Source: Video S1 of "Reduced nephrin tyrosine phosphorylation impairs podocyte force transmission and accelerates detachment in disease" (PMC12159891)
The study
The authors ask whether nephrin, a transmembrane receptor of the kidney slit diaphragm, influences the forces podocytes exert and their adhesion, using cultured mouse podocyte cells and mice.

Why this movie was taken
A differentiated mouse podocyte carries, by adenovirus, a chimera of CD16 extracellular region, CD7 transmembrane region and GFP-tagged wild-type human nephrin cytoplasmic region; anti-CD16 antibody (αCD16) clusters it. GFP is not shown. The cell sits on a collagen IV-coated elastic chip (apparent stiffness 6.8 kPa) imaged by elastic resonator interference stress microscopy (ERISM). Left: phase contrast, cell shape. Right: simultaneous map of chip surface displacement; colour bar +300 (white) to -300 (black), no unit printed; orange is near zero, yellow to white upward, purple to black downward (indentation). Clock in h:min, -02:00 to 02:33, about 3 min per frame (calculated from clock and frame count); negative times are before αCD16, and the label αCD16 marks frames after addition. Scale bar 25 µm.

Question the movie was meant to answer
Does the cell's displacement of the substrate change after αCD16 is added, and if so how, when and where?

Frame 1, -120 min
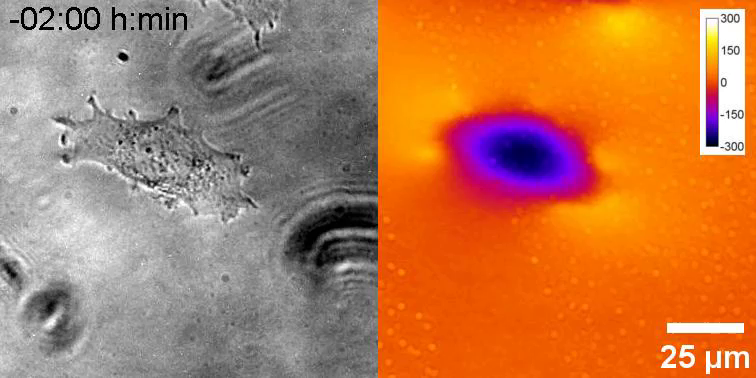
A podocyte grips its matrix through integrin adhesions, and actomyosin tension carried between those adhesions strains the substrate. In the kidney this grip holds the cell on the glomerular basement membrane against filtration pressure, while nephrin joins neighbouring foot processes at the slit diaphragm. From other work, clustering nephrin leads Src-family kinases, chiefly Fyn, to phosphorylate its cytoplasmic tail, which recruits Nck and other adaptors that remodel actin (PMC12203975). The chimera puts that tail under antibody control without a neighbouring cell, so αCD16 will test whether nephrin signalling alone alters the forces on the collagen IV surface.

Two hours before antibody, this cell is well spread, attached and already mechanically loaded. Its elongated body is about 70 µm long, and its edge curves inward between short pointed protrusions, as expected of a cortex under tension strung between discrete adhesions. The chip is pushed down in one oval pit under the cell body, about -275 at its deepest, and lifted to about +110 just beyond each end. That pairing suggests contractility pulling up at peripheral adhesions while the cell body, probably including the nucleus, is pressed down; an elastic layer may bulge around any dent, but separate peaks at the two ends fit pulling better than an even rim would. A second cell at the upper edge also deforms the chip. This is the starting point for judging baseline drift before αCD16.

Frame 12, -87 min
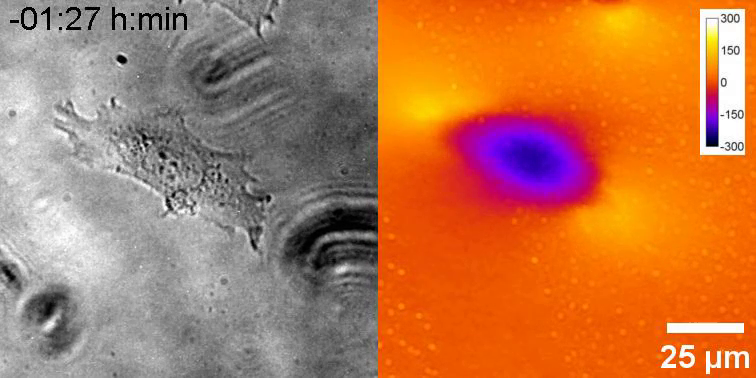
The podocyte is redistributing its load before any antibody is present, so its mechanical baseline is not flat. The pit under the cell body loses its deep core between about -114 and -105 min, from about -275 to -225, recovers a little by -99 min, then eases back to about -225. Meanwhile, uplift beyond the end farther from the dark fringes builds from about 110 at -114 min to a distinct peak near 170 at -96 min, and is still about 155.

Weaker indentation with stronger pull at one end argues against simple relaxation of the whole cell. The cell's outline fits a more polarised pull: it loses several side spikes, narrows the peaked end into a small fan of prongs, and extends a pointed process at the opposite end after about -99 min. Probably adhesions are turning over along the flanks while actomyosin tension concentrates on those at the two ends. Some shallowing could instead come from the body flattening or the nucleus shifting, which this view cannot separate. Any later change in pit depth must therefore exceed this spontaneous drift to be credited to αCD16.

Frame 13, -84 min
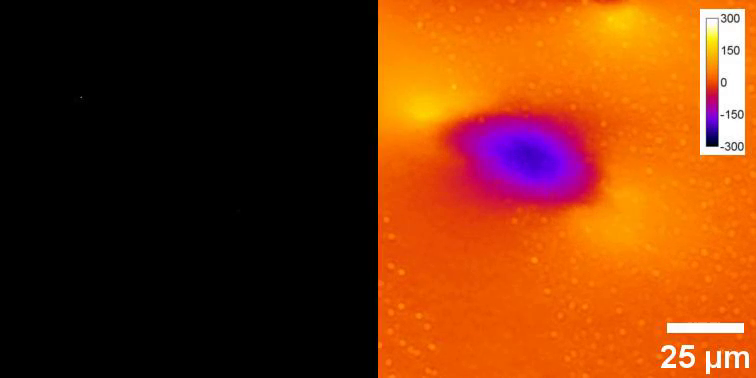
The podocyte eases its load modestly over these three minutes while keeping the same pattern: one oval pit under the body and uplift beyond both ends, with the sharper peak still at the tapered end. The pit becomes about a tenth shallower, from about -225 to -200, and the uplift beyond the opposite end falls by about a fifth, while the peak at the tapered end hardly changes. That is larger than most of the earlier three-minute changes, but steps this size have already partly reversed, so it may not last.

The phase-contrast image is missing at this time point, so the cell's outline and protrusions cannot be checked. The persistent displacement pattern shows that the cell is still attached and straining the chip; probably adhesions near the non-tapered end carry a little less of the actomyosin tension. With no antibody yet present, this remains part of the baseline.

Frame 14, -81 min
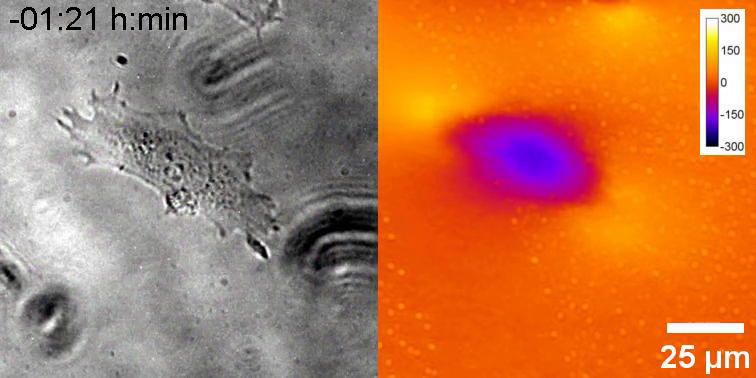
The podocyte remains attached and pulling from both ends, but its load eases again. The pit core shallows from about -200 to -185, and the uplift at the pronged end falls by a little under a tenth, so the slow baseline unloading has now run through two consecutive intervals.

With phase contrast back, the load can be matched to anatomy. The pit lies beneath the thick, granular body, and the stronger uplift sits just outside the prongs. Concave edges between those prongs suggest cortical tension held by a few discrete adhesions, probably integrin-based. A weaker uplift lies near the opposite end, beside its pointed process.

A granular lump on one flank has no distinct displacement peak of its own, so it is probably not a major pulling site. Without antibody, all of this belongs to the baseline.

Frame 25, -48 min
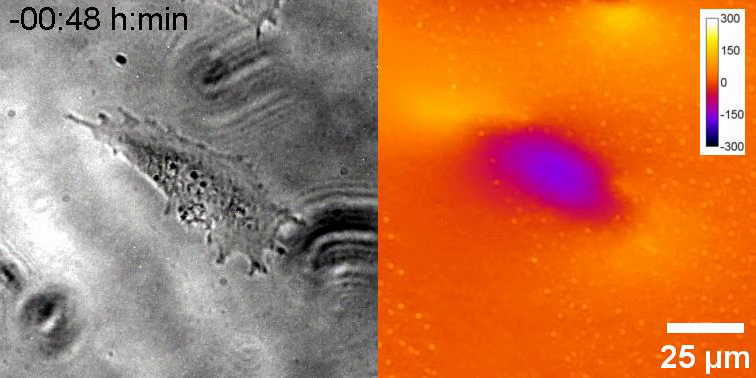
The podocyte is repolarising before antibody: it gathers in its pronged end and broadens the opposite one, so its load shifts along its axis. The pronged end keeps its side prongs until about -69 min, then draws down to one thin process by -60 min. At the other end, new short prongs with curved edges between them appear from about -54 min.

The pit shallows most between -75 and -66 min, from about -185 to about -150, then roughly holds while its centre moves some 8 µm toward the broadening end. The uplift at the narrowing end falls from about 140 to 110, loses its sharp peak and becomes diffuse. This fits adhesions there letting go or being pulled in, so the traction they carried falls, while the broadening end probably builds new ones as in a slow migration step. The uplift at that end also weakens, so pull has not clearly transferred there.

The concentrated pull at the tapered end was therefore temporary, and any αCD16 effect must be judged against both a drifting depth and a moving pit.

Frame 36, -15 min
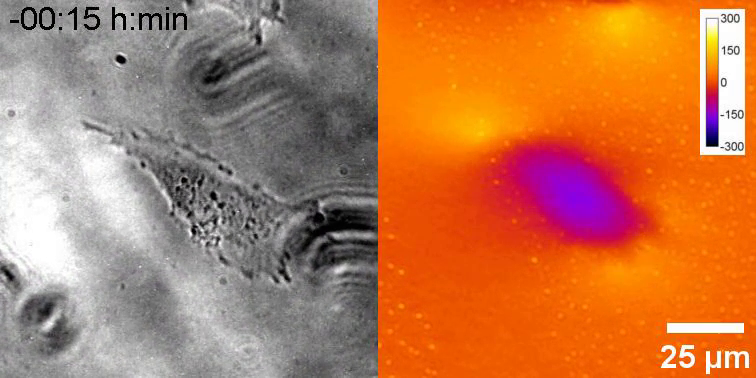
The podocyte is creeping toward its broad end while staying under tension, so its load travels with it. The broad front advances several micrometres and its small scallops give way to a wide concave edge strung between two corners, as expected of cortical tension held at few adhesions. The thin process at the rear shortens by a similar amount, and the pit moves about 11 µm the same way, keeping under the granular body.

Pit depth wavers: it deepens slightly to about -165 by -39 min, shallows to roughly -140 between about -30 and -27 min, then returns near -160 by -18 min; the map at -15 min only repeats the -18 min one, so the load at -15 min itself is not shown. As the pit deepens again, the diffuse rear uplift gathers into a compact peak at the tail process, while uplift beside the front stays weak. Probably the remaining rear adhesions resist being dragged forward and contractility loads them again, so concentrated tail pull has returned well ahead of its earlier site. Without antibody, this podocyte can both lose and regain some indentation within half an hour, so αCD16 must produce something larger or more sustained.

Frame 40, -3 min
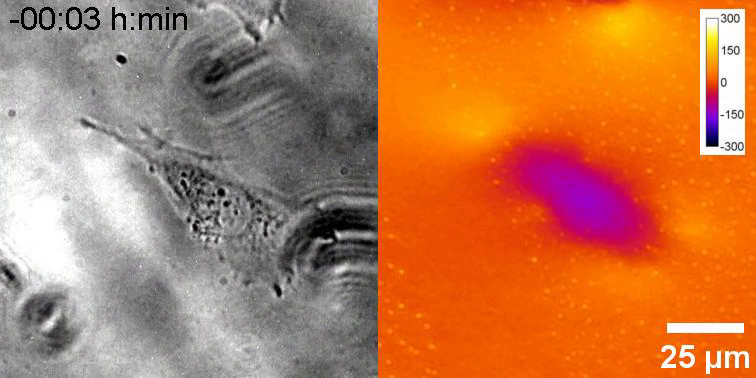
The podocyte gives back part of the load it had just regained and pulls in its rear flank. The pit shallows from about -160 to -140 by -12 min and is unchanged at -9 min. Its deepest point moves about 4 µm toward the broad front, and its outline grows longer and narrower, with a waist in the rear half. The maps at -6 and -3 min merely repeat the one from -9 min, so they say nothing about the cell's load in the last minutes before antibody.

The unloading comes as the edge nearest the second cell draws toward the body, leaving thin strands beside the tail, probably retraction fibres still stuck to collagen IV. The tail tip stays anchored, but its uplift weakens. Probably flank adhesions released, so the contractile cortex bears on fewer anchors; a local drop in myosin activity could look similar. Phase contrast keeps updating after -9 min and shows the strands persisting and one front corner lengthening slightly, so the cell goes on remodelling unmeasured.

The last measured state before αCD16 is therefore a polarised cell near the shallow end of its recent range, and it is nine minutes old.

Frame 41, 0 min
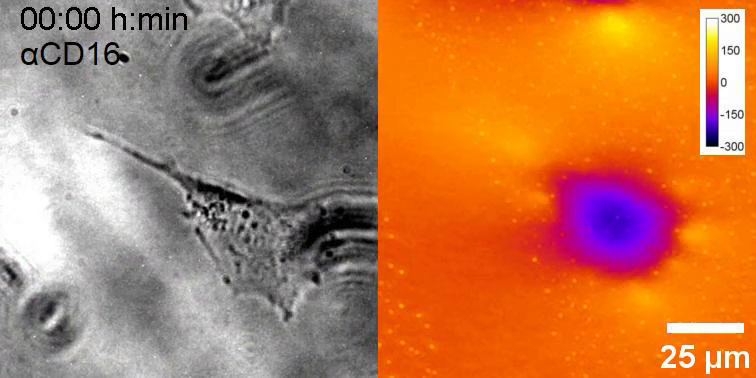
The podocyte has strongly reloaded its substrate and gathered toward its broad front. Against the last real readout at -9 min, the pit deepens from about -140 to beyond -200, its indented volume rises by about 60%, it becomes compact and round, and its deepest point shifts about 10 µm frontward with the granular body. Small uplifts sharpen around the front and beside the rear flank, while the broad uplift at the tail tip weakens slightly. The rear has drawn into one long process with its tip still near its old anchor, and the front corners have advanced into pointed prongs. Probably actomyosin tension now runs mainly between adhesions close around the body.

This exceeds the fluctuations of the past hour, though not the indentation near -275 at the start. It cannot yet be credited to nephrin clustering. Because the displacement map was not refreshed after -9 min, the rise could have begun any time in those nine minutes, possibly before antibody; the large shape change since -3 min also hints at a longer pause than the clock shows. The second cell's uplift strengthens by about a quarter at the same step, making handling, medium change or an antibody effect on both cells plausible shared causes. Rapid Fyn–Nck signalling remains possible; persistence will be more informative.

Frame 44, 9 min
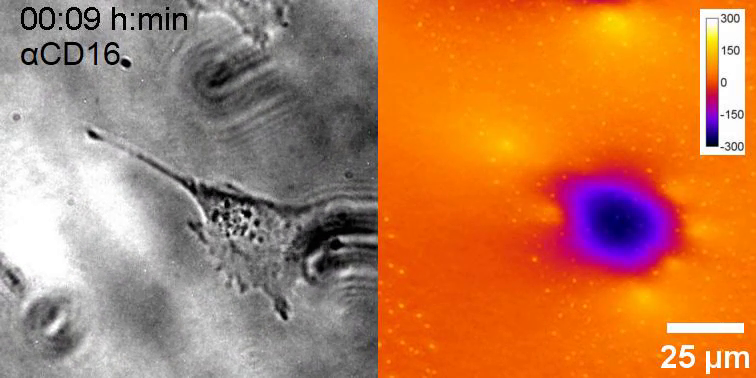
The podocyte keeps its new load and then tightens further, so the reloading at αCD16 addition was not a brief jolt. The pit deepens only slightly by 3 min and holds through 6 min, near -215, then drops to about -265 by 9 min, close to its depth at the start. It neither moves nor widens much, while small uplifts sharpen along the tail process and just beside the front prong. Push and pull rising together fit stronger actomyosin contraction between adhesions that are holding, more than the body simply settling.

The cell's shape agrees: the tail straightens with its tip still anchored, and the flank between rear and front prong draws in, leaving a ragged, spiky edge.

The second cell's uplift falls slightly meanwhile, though it stays above its earlier level, which weakens handling as the cause of this later rise. The whole chip shifts by more than 1 µm between 0 and 3 min, so disturbance around the addition is still a candidate for the first jump. The timing suits nephrin-tail signalling through Fyn and Nck, but that is inference, since this cell reached similar depth without antibody.

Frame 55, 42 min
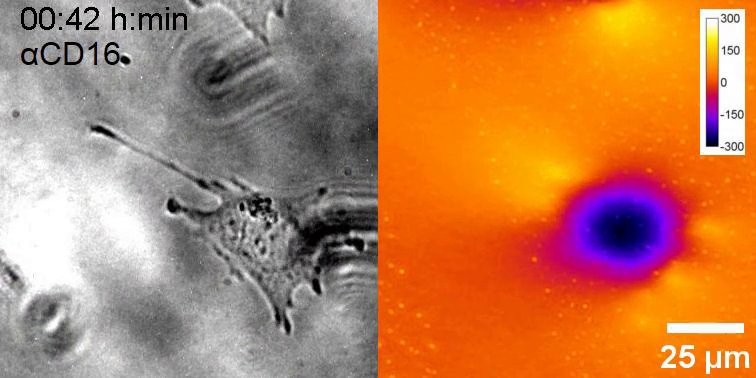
The podocyte now sustains its high load and reorganises the anchors that bear it. The pit reaches the limit of the scale, -300, by 12 min, so a deeper core could be hidden. It then stays near that depth with only small fluctuations, easing slightly by 42 min, without moving much. Its indented volume is more than twice the last value before antibody and about a fifth above that at the start of the movie. The gain from -27 to -18 min faded quickly, so this persistence favours a response to αCD16, though one cell cannot prove it. A review reports that nephrin clustering and phosphorylation control podocyte contractility, with myosin light chain activation and force mapping as evidence, possibly including this same study (PMC12203975).

From about 21 min, the ragged flank resolves into concave arcs between prongs, including a blunt process beside the tail. The tail thins and leaves fine strands at its base, while uplift shifts almost 20 µm from mid-tail toward the body and fades at the tail tip. Probably the tail tip carries less pull, and integrin adhesions nearer the body now bear the actomyosin tension, perhaps rebuilt through nephrin–Nck actin signalling.

The area lifted by the second cell grows by about half, so a cause shared by both cells is not excluded; whether it carries the chimera is unknown.

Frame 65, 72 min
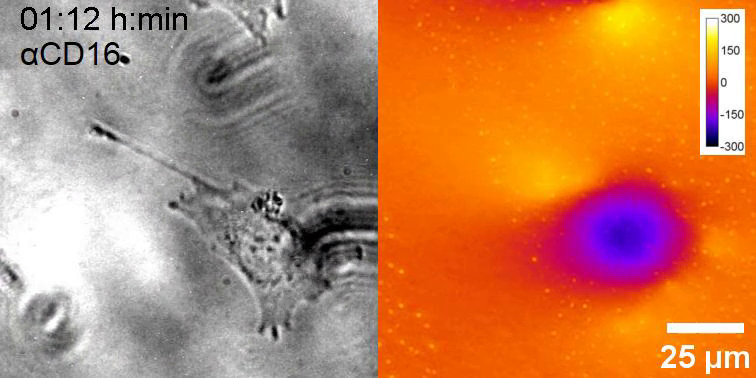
The podocyte is easing off its peak load in a stop-start way while its edges spread between the prongs. The pit shallows from near -290 to about -200 by 57 min, recovers to roughly -250 by 66 min, then returns to about -205. The uplift near the tail base tracks this, weakening, strengthening and easing again, while the small front uplifts weaken. Push and pull moving together suggest that actomyosin tension rises and falls, probably as anchors are exchanged; cell flattening could also lessen the indentation.

The spreading is clearest where membrane fills the gap between the tail and the blunt process, closing it by 72 min, and where the pointed prong opposite broadens into a toothed edge. This suggests local actin protrusion. Clustering the CD16–nephrin chimera promotes lamellipodia in cultured podocytes (PMC3237483), so nephrin signalling could contribute, but baseline remodelling could too.

The sustained load is therefore waning, yet stays deeper than the -140 last measured before antibody. The second cell's uplift strengthens and widens meanwhile, so a shared disturbance does not easily explain this decline.

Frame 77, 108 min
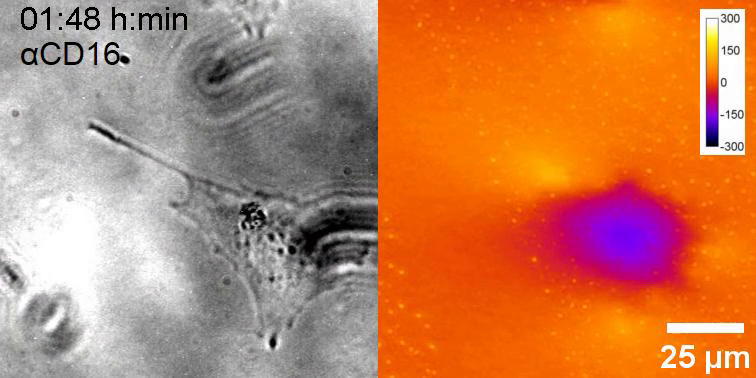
The podocyte gives back most of the depth it gained after αCD16, then recovers part of it while spreading. The pit shallows fastest from 75 to 81 min, reaches about -150 at 96 min, close to the -140 last measured before antibody, and returns to roughly -175 by 108 min. Its indented volume falls less completely, staying more than a quarter above the pre-antibody value even at 96 min. The uplift near the tail base also weakens, so pull and push fall together, as expected if actomyosin tension drops.

The pit turns from round to angular as the flank beside the granular lump moves outward, leaving the lump inside the outline. Probably the body is flattening and sharing its load among more widely placed anchors, which would itself lessen indentation. Anchors still turn over: the toothed prong gathers to one dark tip, and a concave notch reopens between tail and blunt process.

The response therefore looks transient, perhaps as nephrin signalling fades or clustered chimera is internalised, neither visible here; from other work, phosphorylated nephrin can be endocytosed through Nck and dynamin (PMC12203975). The second cell's uplift also eases by about a tenth over 72–84 min and then by nearly half more, so the two cells decline over much of the same period and a shared cause, such as a common stimulus wearing off, cannot be excluded.

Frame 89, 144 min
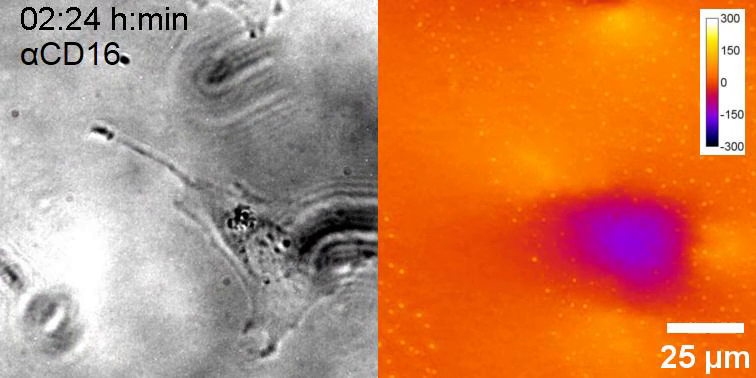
The podocyte has stopped unloading and now hovers a little above its last pre-antibody load, while tension leaves its tail. The pit wavers between about -155 and -180, deepest near 114 min, and ends near -155, so the partial recovery noted at 108 min did not build into a second rise. This supports a transient increase after αCD16, though depths like this also occurred in the baseline.

The tail carries less pull: its straight shaft bends and its base kinks, clearest from 138 min, while the nearby uplift falls by about a quarter and spreads. The tip stays attached, so actomyosin tension along the shaft probably fell without its anchor letting go. The flank beside the granular lump also frays, and the pit loses its small peak there by 132 min.

At the front, the single prong divides into two corners with a concave edge between them, and the uplift beside it drops by more than a third, as if its pull were divided or released. Uplift beside the dark fringes instead rises slightly to about 132 min, then softens. Local anchors therefore still turn over and take load, without restoring the earlier peak.

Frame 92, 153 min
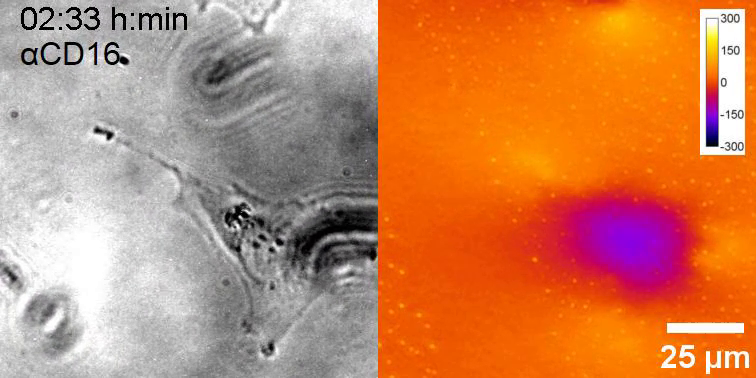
The podocyte ends the movie holding a steady, modest load while still remodelling its anchors. The pit stays near -150 to -160 under the body, with only its front margin drawing in slightly, so contractility and adhesion turnover are probably near balance again.

The tail shaft thins to a thread while its tip stays stuck. From about 150 min, a curved membrane edge spans the tail and the blunt process, partly refilling the notch that had reopened. Uplift near the tail base persists without a clear rise, which fits local actin protrusion more than renewed whole-cell pulling. At the front, one corner shrinks to a compact dark tip, probably a retracting adhesion site.

Overall, indentation deepened from about -140, last measured at -9 min, to the -300 scale limit by 12 min after αCD16, mainly under the body, then largely reversed by about 96 min. That fits transient nephrin-driven contractility, but the drifting baseline, the deep pit at the start, the unmeasured minutes before addition and the lack of a control here leave causation unproven.

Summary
A podocyte grips collagen IV through adhesions, probably integrin-based, and actomyosin tension between them lifts the chip at the periphery while the body is pressed down. From other work, clustering the nephrin tail leads Fyn to phosphorylate it and Nck to be recruited, which remodels actin (PMC12203975).

Before antibody, the cell crept toward its broad end and its load drifted. Indentation fell from about -275 at -120 min to -185 at -75 min and -140 around -30 min, returned to -160 at -18 min, then fell to -140 by -9 min. The maps at -6 and -3 min repeat the -9 min one, so the last minutes before antibody are unmeasured. At 0 min, the first αCD16 frame, the pit was beyond -200, compact and round. It neared -265 by 9 min, reached the -300 scale limit by 12 min, and held near there until about 42 min. Load then eased unevenly to about -200 at 57 min, rebounded to -250 at 66 min, fell to -150 near 96 min and ended near -160 at 153 min. Meanwhile the cell reshaped its prongs and flanks, its tail slackened and thinned, and uplift near the tail base rose and faded.

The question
Yes, displacement changes: after αCD16 the podocyte indents its substrate at least twice as deeply, within 12 min, mainly beneath the body, with smaller uplifts at nearby prongs and later the tail base. The increase lasts a little over an hour. Depth is nearly back by 96 min, although indented volume stays about 30% above its last pre-antibody value. The frames from -9 to 12 min show the rise, and those from 75 to 81 min the steepest late loss.

The movie answers place clearly and timing well except for the onset, which falls in a nine-minute gap between real maps. It answers cause only partly. The cell was nearly as deeply loaded at -120 min, its baseline drifted, and no control antibody or signalling-dead chimera is shown. The second cell's uplift also jumps at 0 min, stays above its earlier level to about 87 min and then collapses, so handling, or antibody acting on both cells, could contribute. A review reports that nephrin clustering and phosphorylation control podocyte contractility and force transmission, possibly citing this same study (PMC12203975).

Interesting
1. The podocyte nearly stops travelling after αCD16. Its pit moves about 24 µm in the 111 min up to -9 min and a further 14 µm by 0 min, but less than 10 µm in the next 153 min. Nephrin signalling might stabilise adhesions, or the stuck tail might restrain the body; it also barely moved in the first half hour, so slow spells occur without antibody. Confidence: moderate for the slowing, low for cause. Test: track many cells with αCD16, control antibody or a tyrosine-mutant tail, imaging paxillin.

2. The tail tip stays attached while its shaft bends and thins and the uplift beside it falls to about half. Adhesion may therefore outlast tension. Confidence: high for the attachment, moderate for the tension loss. Test: cut the shaft by laser at early and late times and compare recoil.

3. The load falls although no washout is indicated. Clustered chimera may be internalised or dephosphorylated, or the cell may simply flatten and share load among wider anchors. Confidence: low to moderate that the decline is the cell's own, since the second cell's uplift is still rising during the first fall (42–57 min) but drops alongside it after 72 min; low for mechanism. Test: follow surface chimera, phospho-nephrin and cell height alongside ERISM, block endocytosis, and check whether neighbours without chimera respond.

